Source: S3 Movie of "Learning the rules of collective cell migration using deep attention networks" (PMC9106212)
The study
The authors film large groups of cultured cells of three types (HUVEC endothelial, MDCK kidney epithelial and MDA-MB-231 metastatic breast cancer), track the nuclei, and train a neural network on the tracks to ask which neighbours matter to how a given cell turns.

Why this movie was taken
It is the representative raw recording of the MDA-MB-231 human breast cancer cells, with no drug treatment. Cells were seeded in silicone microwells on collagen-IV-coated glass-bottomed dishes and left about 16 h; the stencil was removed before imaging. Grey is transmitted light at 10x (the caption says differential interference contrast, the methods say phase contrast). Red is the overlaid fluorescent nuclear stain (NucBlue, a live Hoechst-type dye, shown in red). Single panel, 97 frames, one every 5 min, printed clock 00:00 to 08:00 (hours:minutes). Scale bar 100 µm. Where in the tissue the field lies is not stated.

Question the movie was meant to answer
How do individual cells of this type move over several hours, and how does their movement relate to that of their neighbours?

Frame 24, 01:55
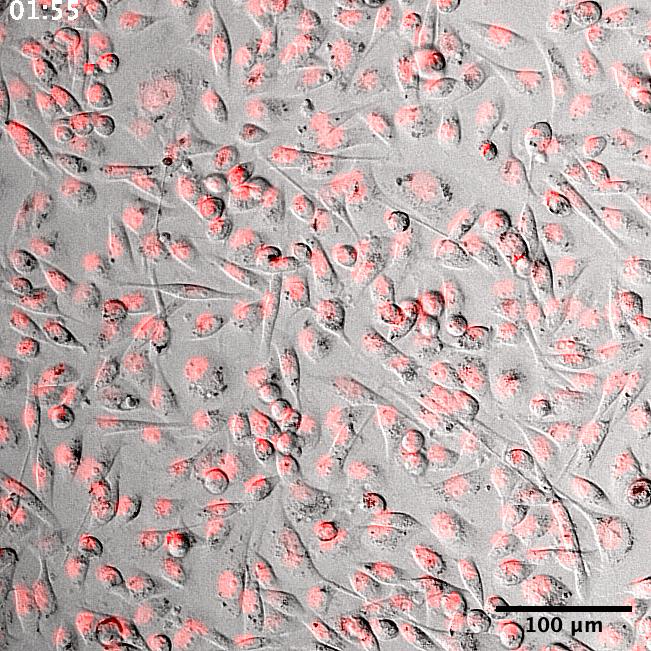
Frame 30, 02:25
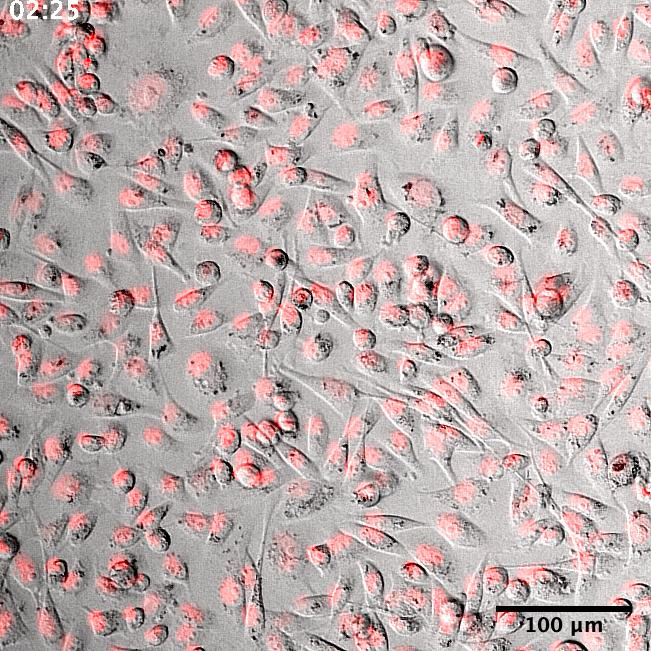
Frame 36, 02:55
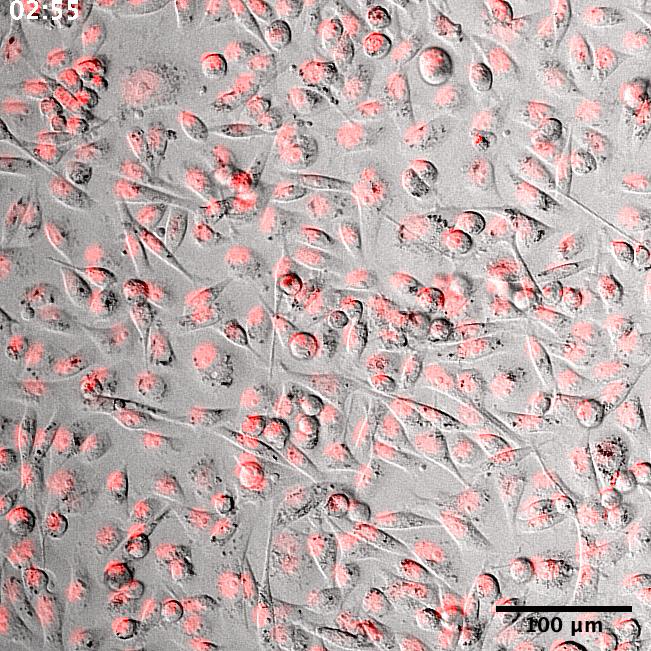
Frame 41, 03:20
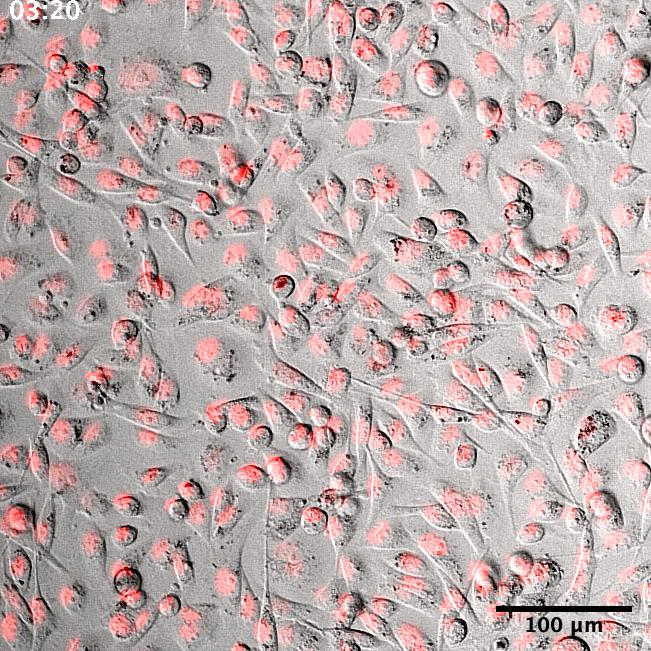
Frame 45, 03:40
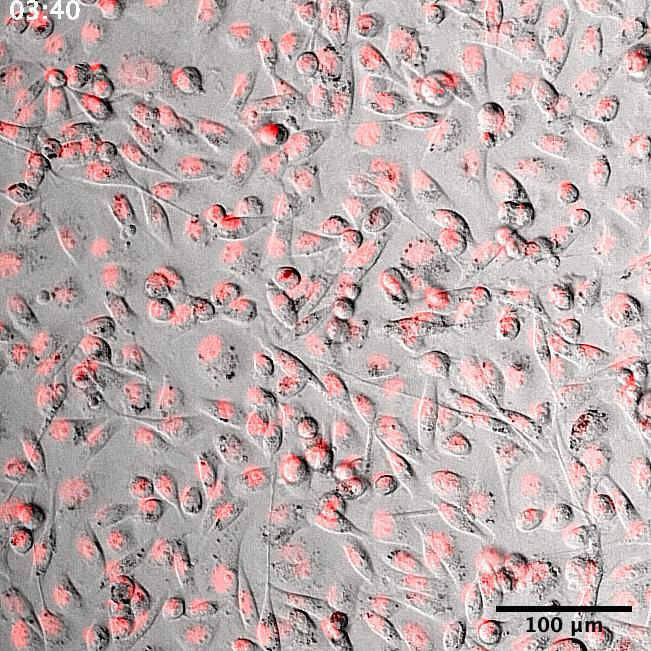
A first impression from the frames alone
An oversized round cell stays spherical for about 5 h, far longer than mitosis should last, with a ring around its stained centre. Seen: a sphere about 23 µm across, against roughly 15 µm for ordinary round cells, can be followed through the sampled frames from about 01:35 to 06:50. It drifts tens of µm and neither spreads nor divides. In several frames (about 04:45-06:20) a stained centre sits inside a clear ring. A very similar sphere is present higher up from 00:00. The notes do not follow this cell over time. Known: normal mitotic rounding usually lasts about an hour. Inference: it could be a cell-in-cell structure (entosis or cannibalism), a giant cell arrested in mitosis, possibly through NucBlue/UV damage, or a stably non-adherent living cell. Cell-in-cell would be notable because these cells have little E-cadherin, which classical entosis usually needs. The ring could also be an optical edge of a tall sphere.

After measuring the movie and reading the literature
One large cancer cell stays round eight hours
One unusually large breast cancer cell stays ball-shaped and undivided through a whole eight-hour film, while one slightly smaller ball-shaped cell nearby divides after about an hour and a half; why the large one stays round cannot be told from this film.

The cause of this cell's roundness cannot be tested in this file: there is no z-stack, membrane label, chromatin marker or dye-free control, and no second MDA-MB-231 movie. What can be shown is the shape and its duration, for one cell.

The large sphere is real and probably lasts longer than stated. Followed by eye in 97 of 97 frames, it is already round at 00:00 near the top edge and still round, though blurred and crowded, at 08:00. Identity is weakest at frames 14-24 and 86-91; the safest stretch alone (frames 25-86) is about 5 h. It is about 26 µm wide in 24 of 25 fits, and it is the longest of 83 tracks in a stricter detector. It does not visibly spread or divide.

The movie supplies one comparison. A 22.9 µm sphere stays round for about 1.5 h, then elongates and becomes two bodies. It has a similar rim and off-centre stain, so a ring does not by itself show an inner cell. A measured texture profile does not find a separate ring in the target at all. The target is only about 13% wider; its duration is what stands out, one cell against one.

A cell held in mitosis and a large, poorly attached non-mitotic cell both fit. The overlay is compressed and clipped, so chromosomes cannot be recognised, and stain totals are uncalibrated. Measurements that do not fit neatly: no plate or anaphase was resolved, the interior looks more granular than the dividing cell's, and red falls over time while the field stays constant. Dye or light damage is a weak cause, since the cell was round at the first frame and another cell divided under the same light.

A small round cell, attached from the start (identity ambiguous at frames 14-16), enters the outline at frame 24 and is gone at 26; no exit was seen to frame 57. Neither diameter nor red clearly rose, though both tests are weak. The authors state that these cells crawl over each other, so overlap remains likely, and the target was round beforehand.

The searched text, Figs 1, 4, S2, S12 and S19 and both responses do not describe it. Mitosis-linked entosis is known in MCF7 and HCT116 (PMC5505699). New is one undrugged, long-rounded large cell: genuine, mildly curious, mechanism open.

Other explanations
1. Cell-in-cell (about 15%). For: 1 small attached cell vanishes into the outline at frames 24-26 with no exit seen. Against: the target was round 2 h earlier; no rise in diameter (about 25-26 µm before and after; only 1 good fit before, and +6% is near the fit scatter, so this is weak); no clear rise in red; no inner boundary or second nucleus. The cell may lie above or below. 2. NucBlue/light arrest (a cause within the mitotic reading, untested; perhaps 10%). Against: already round at the first frame; 1 sphere rounded and divided under the same light. 3. Optical edge of a tall sphere: probably adds to the ring but does not explain duration. 4. Dying or swollen cell (about 8%): no collapse over 8 h, and a nearby apoptotic-looking body differs, but falling red is compatible. 5. Different cells in turn (about 4%).

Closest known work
Nearest opened: PMC5505699 (keywords): mitosis-linked entosis in adherent MCF7 and HCT116 cells; same theme of rounding and engulfment, but MDA-MB-231 gave no match and internalisation here is unproven. PMC10620154 (opened): strong light prolongs mitosis in RPE1, about 20 to 29 min, far from 8 h. Abstract only: PMC4648412, tumour cells lacking E- and P-cadherin did not form homotypic cell-in-cell structures by entosis; PMC10787830, entosis without E-cadherin dependence in liver cancer; PMC5431940, viable detached MDA-MB-231 after drugs; PMC9960874, giant polyploid MDA-MB-231 after doxorubicin. Left as new: one undrugged example of an about 26 µm cell staying round for about 8 h; no new mechanism.

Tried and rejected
Hough tracking: noisy radii (5th-95th percentile 14.8-29.6 µm), replaced by circle fits. First field detector returned nothing; the second was promiscuous (76-185 hits per frame); the third (about 45 hits per frame) finds the target and the dividing sphere but still tracks false objects, so no frequency of long-rounded cells or of divisions is claimed. Diameter fits on the long-rounded neighbour failed (10-23 µm). Texture profile found no inner boundary or clear ring and would not resolve a thin vacuole. Exit of the small cell: the round cell at frames 49-51 is explained by an elongated neighbour arriving from below. Paired red bars at frames 85-86 were not taken as anaphase, because the colour is block-compressed.

